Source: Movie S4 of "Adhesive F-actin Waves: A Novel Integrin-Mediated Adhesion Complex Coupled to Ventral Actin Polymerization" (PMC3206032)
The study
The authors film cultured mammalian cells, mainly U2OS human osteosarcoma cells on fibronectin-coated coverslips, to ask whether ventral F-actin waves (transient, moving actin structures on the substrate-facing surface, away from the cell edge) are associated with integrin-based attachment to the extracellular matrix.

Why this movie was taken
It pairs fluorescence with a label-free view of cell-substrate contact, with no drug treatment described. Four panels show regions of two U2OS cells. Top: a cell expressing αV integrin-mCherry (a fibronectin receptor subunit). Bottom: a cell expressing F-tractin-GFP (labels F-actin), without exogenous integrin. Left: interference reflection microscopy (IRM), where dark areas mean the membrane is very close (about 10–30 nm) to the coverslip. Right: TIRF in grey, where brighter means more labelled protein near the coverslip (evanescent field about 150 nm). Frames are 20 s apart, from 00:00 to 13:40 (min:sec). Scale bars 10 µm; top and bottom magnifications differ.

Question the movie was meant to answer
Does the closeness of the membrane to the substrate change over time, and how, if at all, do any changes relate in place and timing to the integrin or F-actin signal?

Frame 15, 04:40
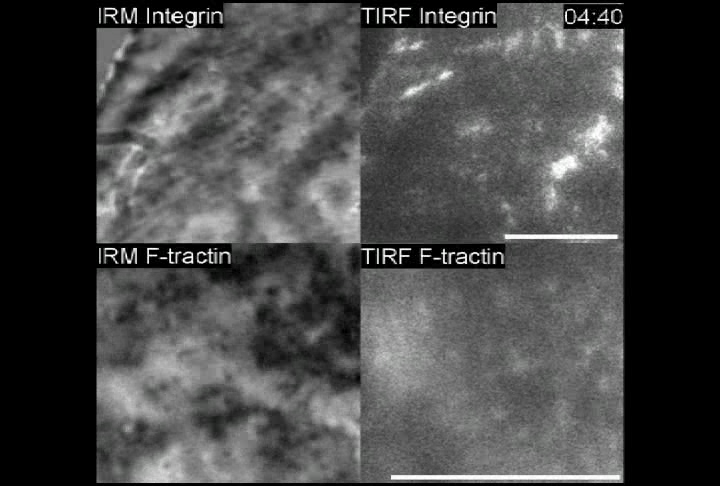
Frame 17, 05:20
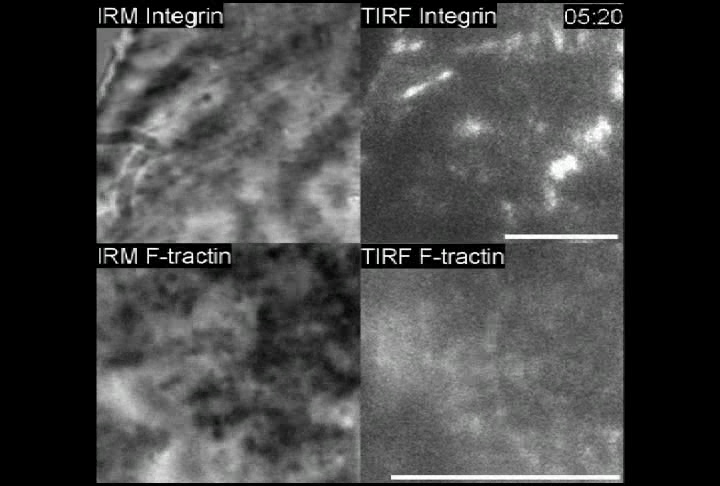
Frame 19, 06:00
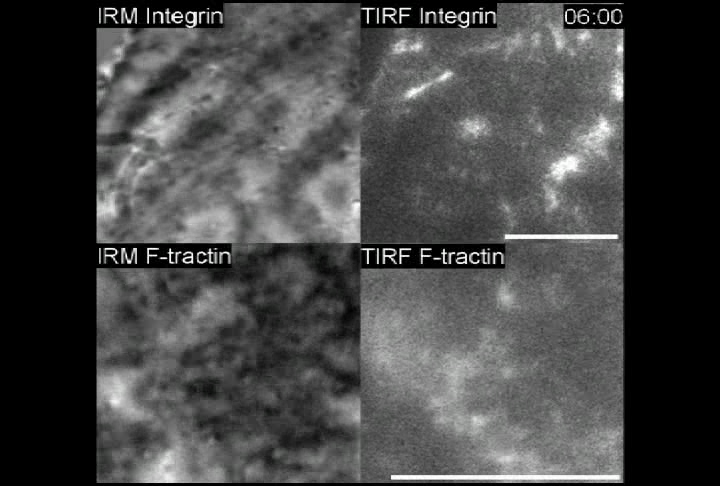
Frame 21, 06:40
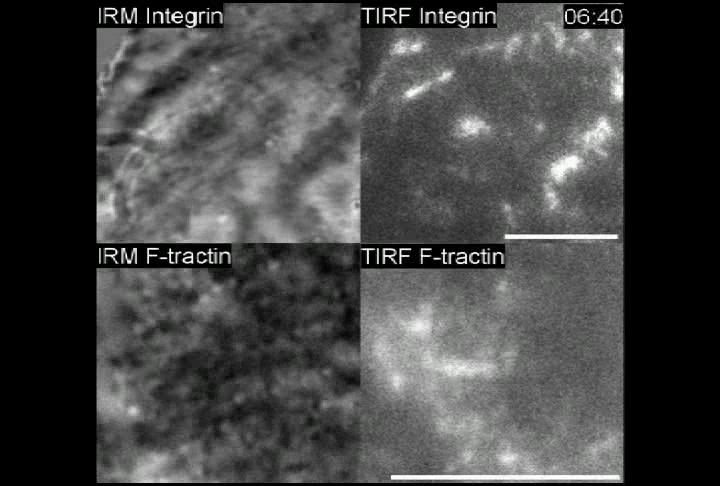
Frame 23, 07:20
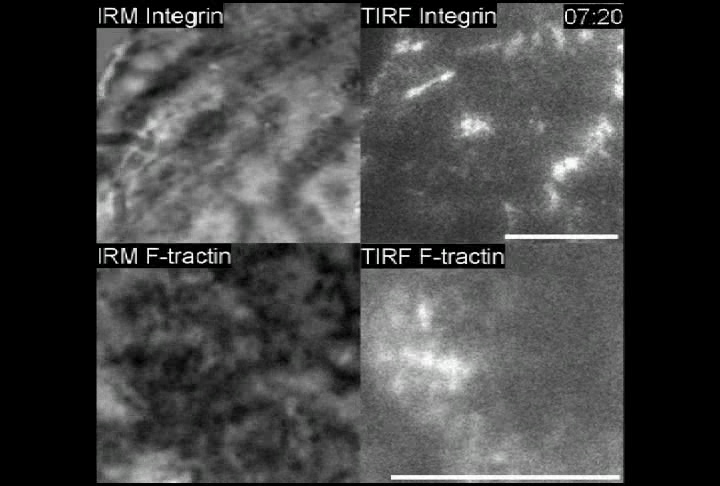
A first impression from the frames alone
Close contact arrives with the F-actin wave but outlasts it by about two minutes. Frames: the membrane descends within about one frame of F-actin arriving. It stays close after F-actin has gone (near half of the band: actin at about 05:00-05:40, still close at 06:00-06:40), and lifts from about 07:20. So there are two bands, a leading actin band and a wider trailing contact band. Established: integrin adhesions can persist for minutes. Inference: actin growth starts a contact that a slower anchor then holds. If so, the anchor's unbinding, and not actin loss, sets when the membrane lifts.

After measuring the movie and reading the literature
Membrane stays close after actin wave passes
In one filmed cell, as an actin wave crosses the underside the membrane drops toward the glass within about 20 seconds and in most places lifts one or more minutes after the actin has faded, which the source paper already plots and explains by adhesion receptors that outlast the actin.

What is untested comes first. No cell in this paper's movies carries F-actin, IRM and integrin together, and no blocking experiment measures how long contact lasts. The anchor, and the idea that its release sets the lift, are therefore inference. The count is one wave in one cell.

The observation holds. As F-actin enters from the right, the bright raised band in the IRM panel goes dark. In 32 of 39 blocks darkening follows actin, by a median of 15 s. In 36 of 39 the membrane lifts after actin falls. Blocks that receive actin early darken early (r=0.85, against 0.63 at the 99.9th percentile for shuffled blocks), so this is not a focus change; the match of falls is weaker (r=0.63, above the 95% but not the 99.9% null level).

The length of the hold needs narrowing. At the end of the band named by the first reader it is about 150 s. Across the view the median is 62 s or 164 s, depending on the reference level, and by the first only 6 of 39 blocks reach two minutes. Release is a gradual fade: at the end of the film 38% of the contact remains in the median block.

The mechanism is partly supported. In the companion cell integrin and darkness move together in eight of eight chosen regions, but only two patches show a complete rise and fall. In Movie S3 integrin falls after Arp3 at 27 of 31 sites. Against an integrin-only holder, darkness starts about 50 s before integrin in those two patches, and by one of two measures outlasts it by about 57 s. Against an actin-free hold, dim actin is still measurable in 20 of 39 blocks at half-lift, although its median is 9% of the wave. Passive relaxation is not excluded.

The source paper, opened alongside the first measurements, already has this. Figure 4D plots actin and inverted IRM through a wave, with IRM falling later. Figure 4E gives the rise lag, 48±30 s in 12 measurements. Figure 1 and Table S1 show integrin outlasting actin by 112-135 s. Figure 7 and the Discussion say actin leaves, then adaptors, then integrin, after which the membrane is no longer tethered. Figure 4B stops before the fall, so the last step is the authors' inference too. What remains is an unreported fall lag and a slow tail. I score it as real, ordinary and already published.

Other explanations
1) Dim residual F-actin holds the membrane (0.15): detectable in 20 of 39 blocks at half-lift, so this refuter named by the first reader is partly met; against, it is a median 9% of wave amplitude and not detectable in 19 of 39. 2) Passive slow relaxation or weak nonspecific adhesion (0.15): fits gradual, incomplete recovery and the tail beyond integrin by one measure; against, the integrin match. Not separable with this movie. 3) Focus or display artefact (below 0.05): rise times vary from place to place with actin (r=0.85 against null 99.9% 0.63), almost no clipping; the nonlinear IRM grey scale still makes durations approximate. 4) F-tractin bleaching (below 0.03): actin ends at different times in different places and panel mean barely drops, 79.5 to 78.1.

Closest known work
PMC3206032 (opened), the source: same movie, same plot (Fig 4D), same model (Fig 7). Left over: a number for the IRM fall lag, and the slow, incomplete recovery of contact. PMC2851664 (opened, matched passages only): Dictyostelium actin waves, polymerisation phase then longer depolymerisation; those passages give no membrane distance after actin. PMC5762918 (abstract opening only): faster mast-cell waves with membrane-shape feedback. PMC12380181 (review, abstract opening only).

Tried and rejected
A fixed two-minute hold everywhere: rejected, 6 of 39 blocks by the late-level measure. Actin wholly absent during the hold: not supported, 20 of 39 blocks above 3 SD. Whole-panel focus change: rejected for the rise by the shuffled-block null; the fall match (0.63) passes the 95% but not the 99.9% null level. r=0.94: withdrawn because of its filter. S1 cross-correlation peaks at a plateau of 260-300 s and S2 is broad and weak at 60-80 s (r=0.20): neither gives a usable lag. Pre-wave lift: IRM is brighter just before actin than at the start in 35 of 38 blocks (median 10 grey levels), but the panel brightens overall before the wave and Fig 4D shows a similar small dip, so it is not claimed.

